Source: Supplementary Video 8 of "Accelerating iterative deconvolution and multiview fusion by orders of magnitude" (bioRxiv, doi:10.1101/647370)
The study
The authors develop deconvolution, view-registration and deep-learning methods for 3D fluorescence images and test them on cells, worm and zebrafish embryos and cleared mouse tissue.

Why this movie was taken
It is a higher-magnification subregion of a long recording of the posterior lateral line primordium in a live, anaesthetised (MS-222) zebrafish embryo, about 32 h old, mounted in agarose. Lyn-eGFP under the ClaudinB promoter marks cell boundaries within and outside the primordium (blue). Red is not a second marker: one immune cell was segmented by hand from the same signal and false-coloured, so its outline depends partly on thresholding. Volumes were taken by dual-view light-sheet microscopy (diSPIM) every 30 s, fused and deconvolved. Two 3D renderings of the same volume: tilted face-on view (top) and side view (bottom); z is normal to the coverslip. Skin is also in the volume. Printed clock 60.0 to 157.5 min; scale bar 30 µm.

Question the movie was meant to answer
How do the position and shape of the immune cell change over time, relative to the primordium and the skin?

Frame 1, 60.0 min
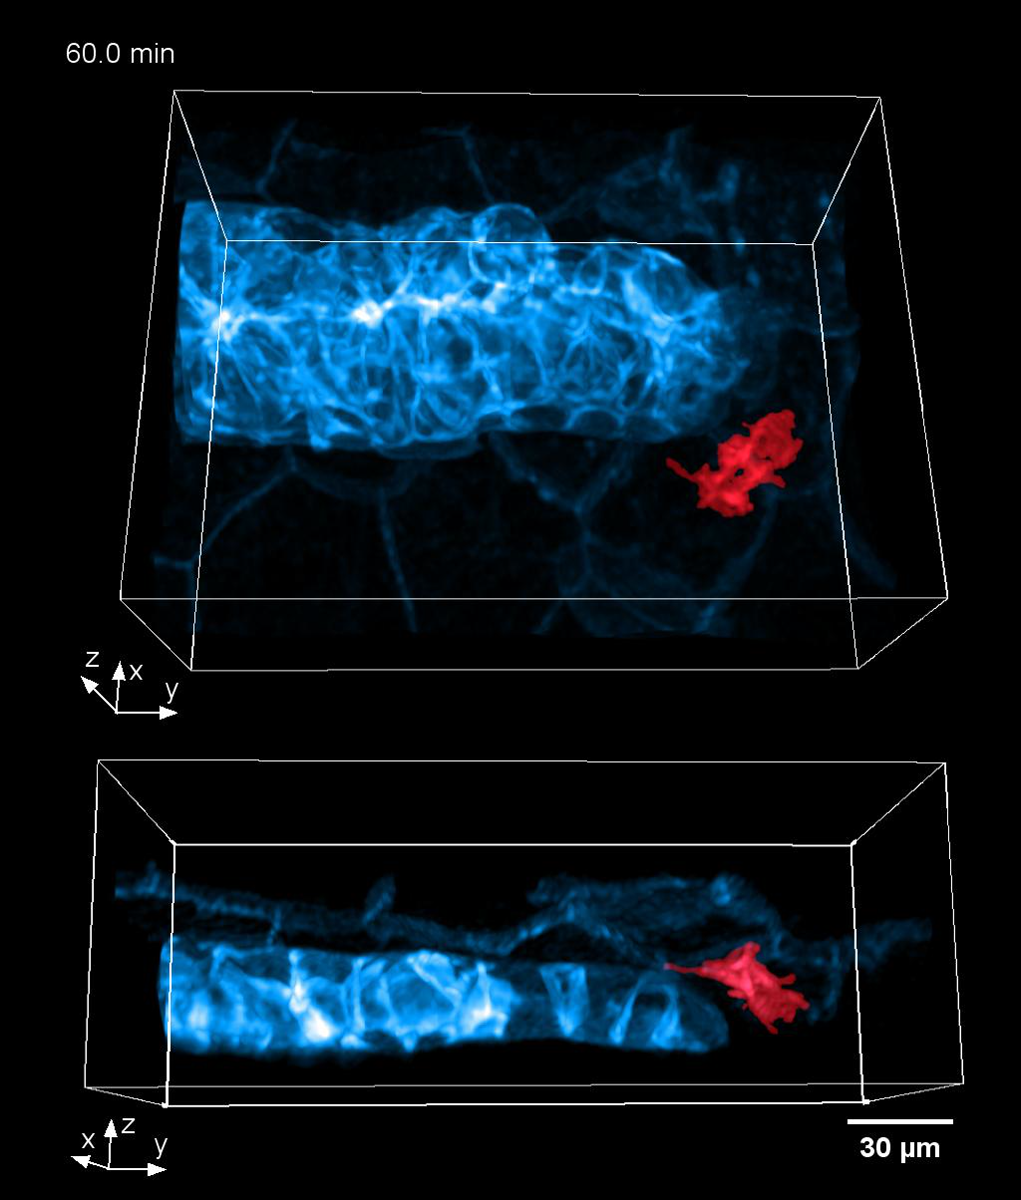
The posterior lateral line primordium is a cohesive group of roughly a hundred epithelial cells that migrates beneath the skin toward the tail. In other work, its cells follow Cxcl12a through Cxcr4b, while trailing Cxcr7b removes the chemokine and so helps generate a gradient. Wnt activity maintains the leading zone, and FGF signalling behind it organises cells into apically constricted rosettes that are deposited as neuromasts. Immune cells share this narrow space between skin and deeper tissue, and the recording asks how one of them moves and reshapes there.

Here the primordium is a compact column, its Lyn-eGFP membranes converging on intense foci that are probably the apical centres of rosettes. Its tapered free end is probably the leading tip. Fainter, widely spaced boundaries outline large, flat skin cells, which the side view places as a thin sheet above the primordium.

The immune cell lies just ahead of and beside this tip, in the subepidermal space. Its ragged body and slender process, extended back toward the primordium near the skin's underside, suggest an active, probing cell, though one time point cannot show its direction. No lineage marker identifies it; a macrophage is plausible, a neutrophil possible. Fine edges and apparent holes may partly reflect segmentation.

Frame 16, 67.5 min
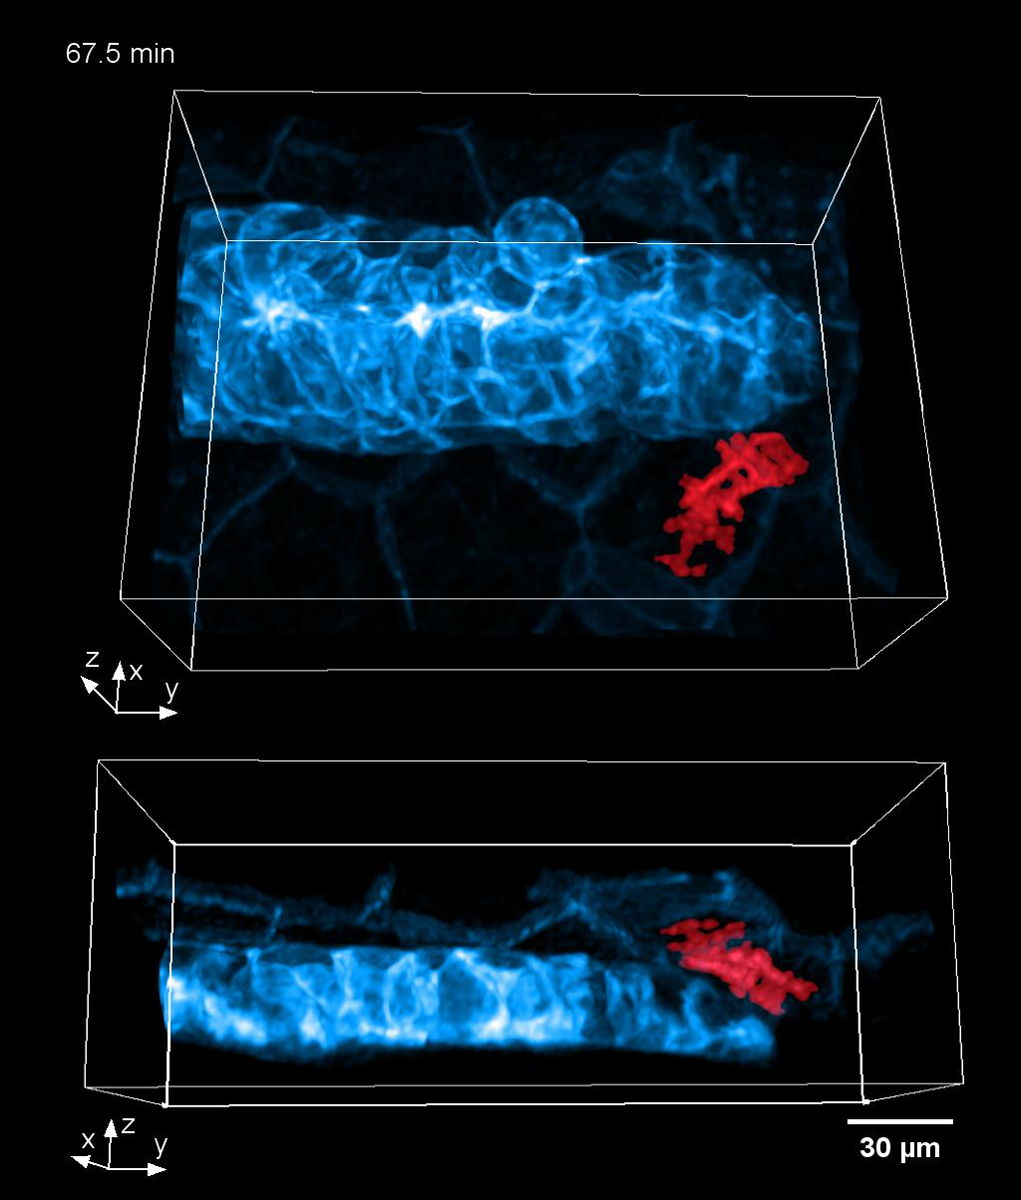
The primordium migrates as one body toward the immune cell. Its tip and bright rosette foci advance together by roughly 15 to 20 µm (at least 2 µm/min) by the printed bar while skin boundaries stay fixed, which rules out sample drift and confirms that the tapered end leads. Distances in these notes follow that bar, but the same structures measure about 2.2 times smaller in the authors' overview recording of this embryo. That puts the pace near 0.9 µm/min, close to the 0.8 µm/min published for this primordium (PMC7688310). Such coordinated movement fits cells mechanically coupled by adhesion.

The immune cell reshapes more than it travels. Its slender process toward the primordium is withdrawn by about 62.5 min, apart from a brief knob at 63 min. A new protrusion then extends away from the primordium's flank, partly shortens, and extends again, leaving the cell elongated and branched. Its far end rises toward the skin's underside while its near end stays close to the advancing tip. This resembles actin-driven probing, perhaps with some crowding by the primordium, though contact is not established.

A primordium cell in the opposite flank, already rounded at 60 min, becomes nearly spherical and bulges outward, still attached. Mitotic rounding is likely, but no division is visible, and extrusion remains possible.

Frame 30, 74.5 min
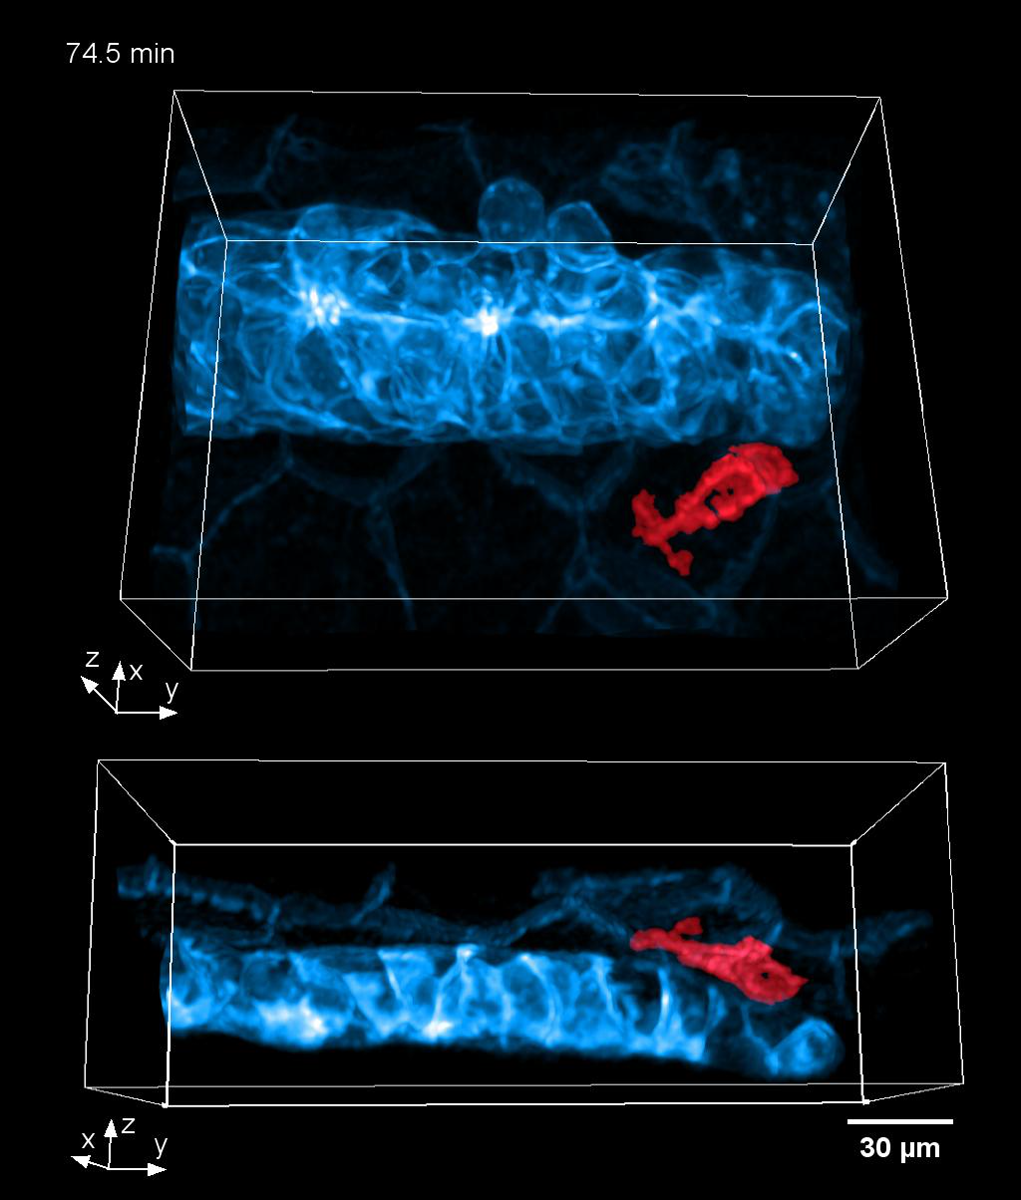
The rounded cell at the primordium's flank completes a division, confirming mitotic rounding and weakening the extrusion alternative. It stays nearly spherical until about 70 min, widens by 71, furrows by 72 and becomes two round daughters by 73.5. This fits actomyosin-ring cytokinesis, splitting the cell roughly along the migration axis. The pair barely moves while the primordium slides past by some 15 to 20 µm by the printed bar (2 to 3 µm/min). Because the cell lay within the flank at 60 min and has bulged out of it, the likeliest reading is a primordium cell that loses traction on its surroundings while rounded; adhesion is not labelled, so this stays a guess.

The primordium's tip travels beyond the immune cell, passing beside and below it. The immune cell is not swept forward, which argues against strong pushing. Its far end shortens by 68.5 min, then re-extends rearward and forks beneath the skin, aligning the cell more closely with the primordium. Repeated retraction and extension suggests continued probing around a nearly stationary near end. The opening in its body may be a membrane fold or a thresholding gap.

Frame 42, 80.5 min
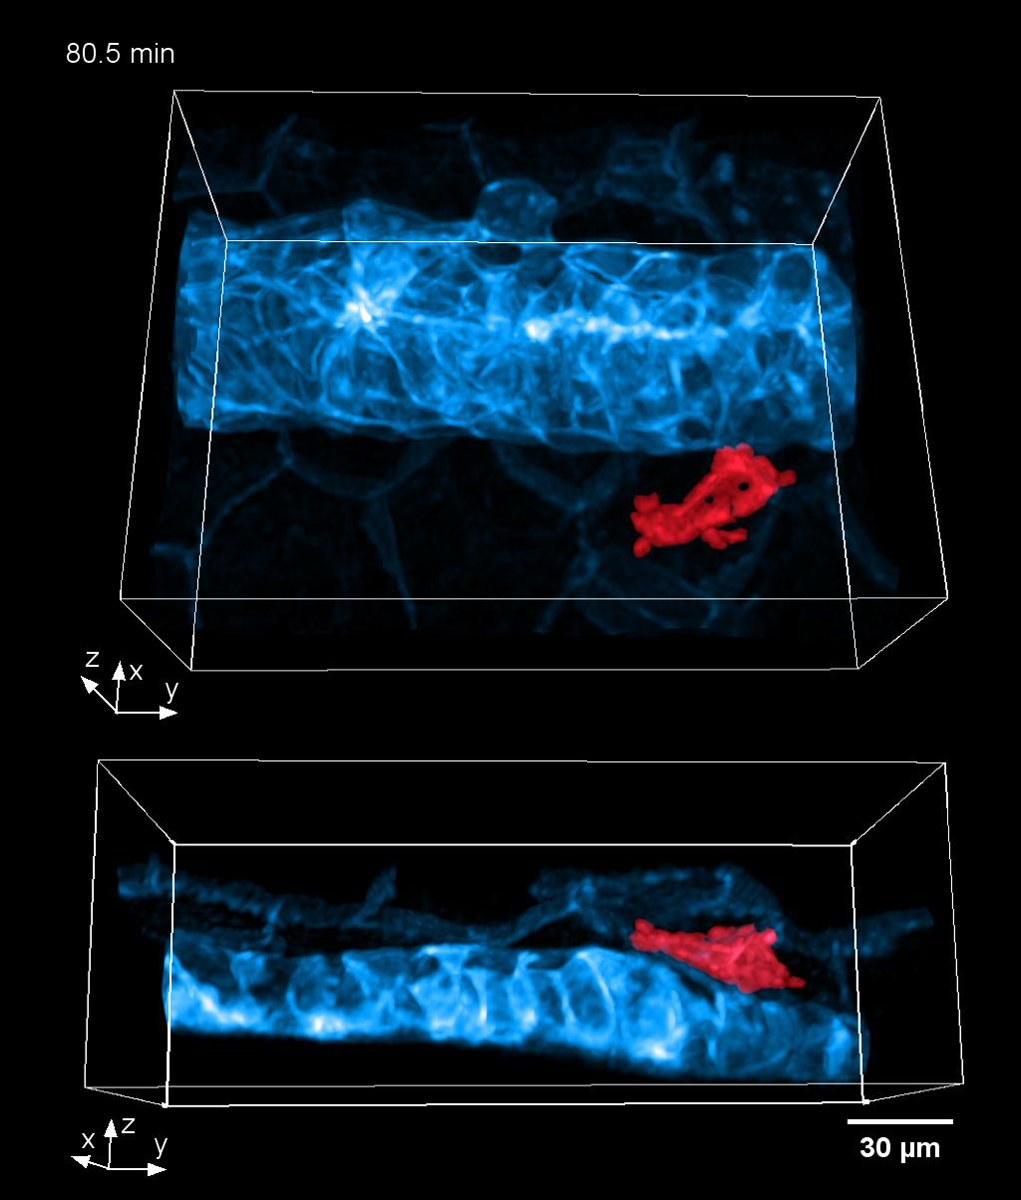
The primordium keeps migrating while the immune cell holds its ground. The rosette foci advance another 13 µm or so (about 2 µm/min), carrying the leading tip out of the imaged volume, so the broader body now passes beside and below the immune cell. Even so, both ends of the immune cell stay almost fixed, further evidence against being dragged or pushed along.

It remodels in place: the long prong at its rear end retracts by about 76.5 min, short side spurs form, and its front end thickens and rises toward the skin by 79.5 min. This compacter shape fits actin-driven probing without net polarity; the opening in its body largely fills, perhaps partly through thresholding.

The two daughter cells diverge. The leading one flattens into the primordium's flank by about 78 min, as a primordium daughter regaining contact with its neighbours would, though overlap in projection could mimic it. Its sister remains rounded and nearly stationary outside the flank, probably still lacking traction.

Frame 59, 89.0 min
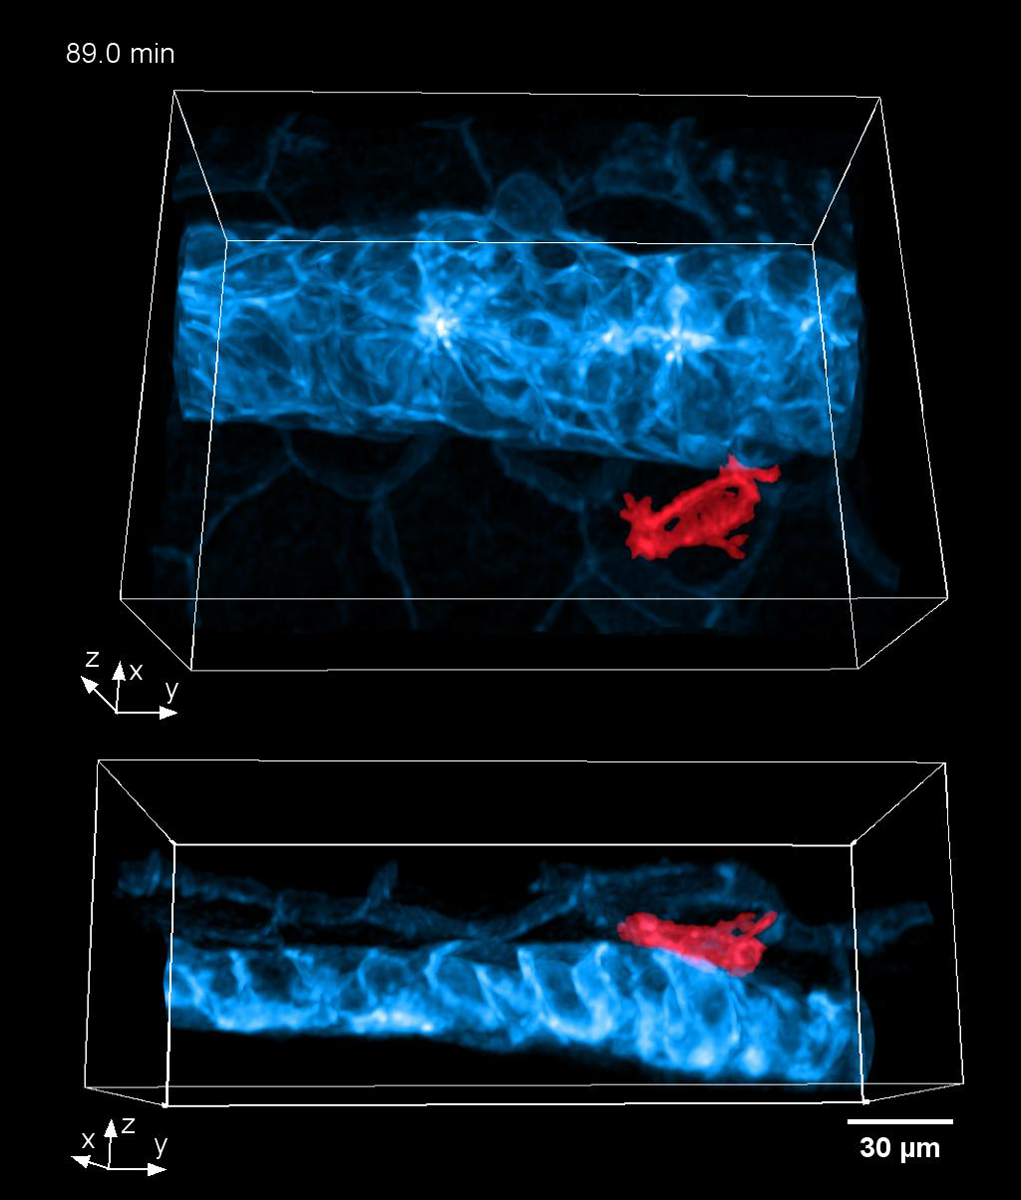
The primordium keeps migrating at about 2.5 µm/min while its internal architecture sharpens. The trailing rosette focus advances some 20 µm. Ahead of it, a continuous membrane-rich midline seam resolves by about 85 min into two concentrations, and the forward one becomes star-shaped by 86 to 89 min as boundaries converge on it. Cells there are probably gathering their apices into a new rosette, consistent with the FGF-dependent, myosin-driven apical constriction known from other work, though neither is labelled here.

The primordium's thicker body now reaches the immune cell, which stays in place. From about 83.5 min the immune cell's front end sends a prong over the primordium's flank, and this narrows and forks by 89 min. Its lower front tip withdraws and a branch rises toward the skin, leaving the cell flatter between the two tissues. Active probing and upward crowding by the primordium could both contribute; overlap in projection does not prove contact.

The rounded sister cell lags behind as the migrating flank slides past, still without visible spreading.

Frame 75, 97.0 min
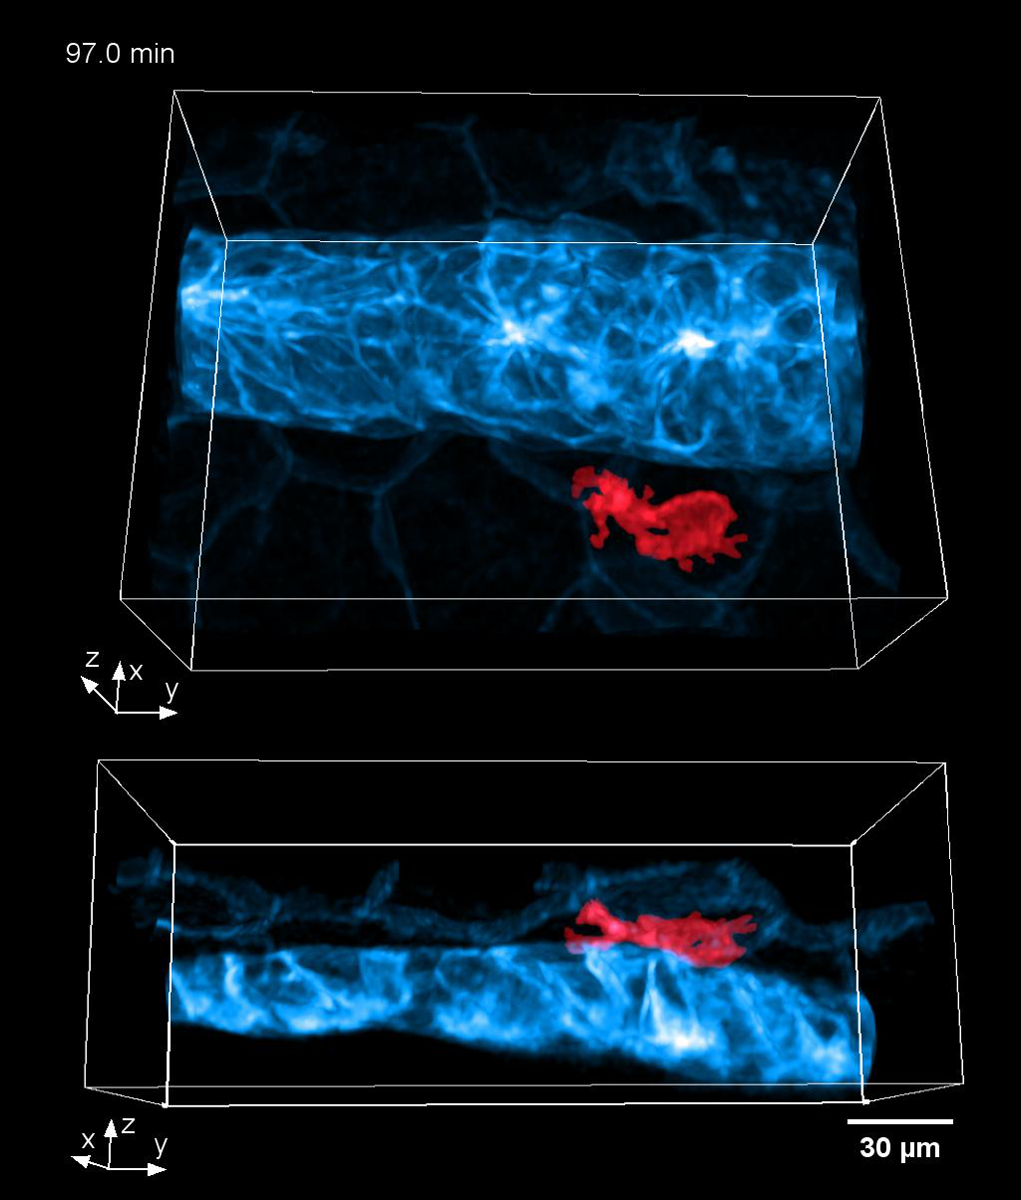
The immune cell reverses its reach and begins to shift rearward. The forward prong over the primordium's flank shortens by about 90.5 min, then from 93 min its rear end grows a knobbed, branching arm some 15 µm rearward by the printed bar, against the primordium's motion, which argues against passive drag. One branch rises toward the skin's underside while a lower one runs along the primordium's upper surface, with a thin process overlapping the flank at 96 min. The front edge retreats by 6 to 10 µm and the cell's centre moves rearward by up to 10 µm, its largest step so far. Rear protrusion with front retraction is what a crawling cell would show, although part of the shift is the growing arm itself.

The primordium advances another 20 µm or so (about 2.6 µm/min). Its two midline concentrations draw together by 94.5 min and resolve into one compact focus, consistent with apices consolidating into a single rosette, so the forward star I described was transitional. Another focus enters at the trailing edge.

The rounded sister flattens from 93 min, shifts forward and blends into the flank by 97 min, consistent with delayed reintegration of a primordium daughter.

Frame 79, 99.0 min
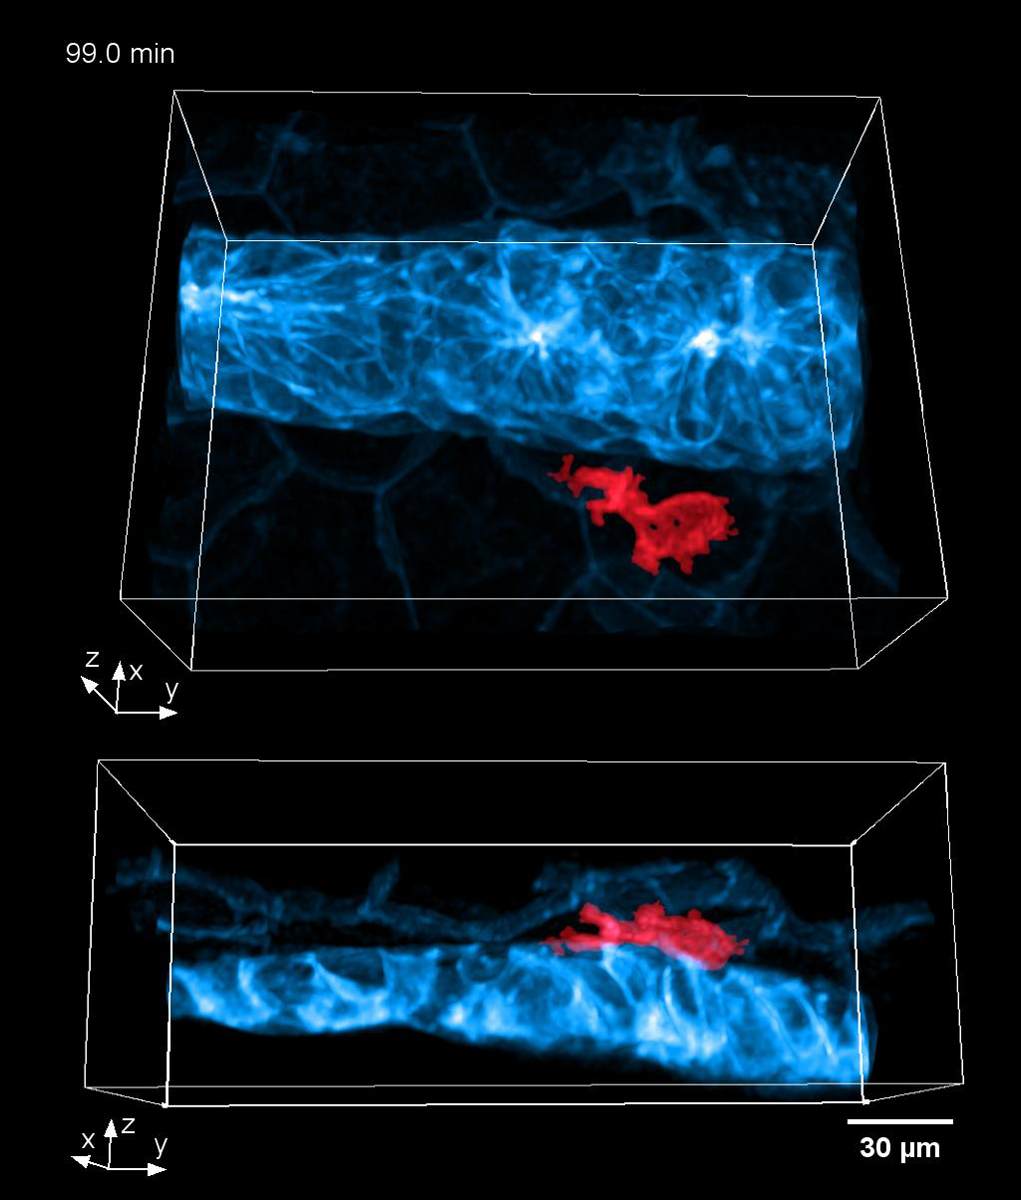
The immune cell keeps extending its polarity rearward, with slight retraction at its opposite end. The knobbed arm narrows and ends about 6 µm farther back by 99 min, while the two front prongs are drawn in and the front edge recedes by roughly 3 µm. In the side view the arm's tip runs low, near the primordium's upper surface. Its farthest reach, at 98.5 min, appears only once, so it may be a brief filopodium-like probe or a thresholding effect. Rear protrusion with front retraction is what a cell starting to crawl would show, but the bulk of the body has barely moved, so this is still mainly reaching.

The primordium advances unevenly: the rear rosette focus moves about 6 µm, the front one only 2 to 3 µm, narrowing their spacing by roughly 3 µm. This is probably local cell rearrangement or a shift of the front rosette's apical centre; the interval is too short to indicate sustained compression.

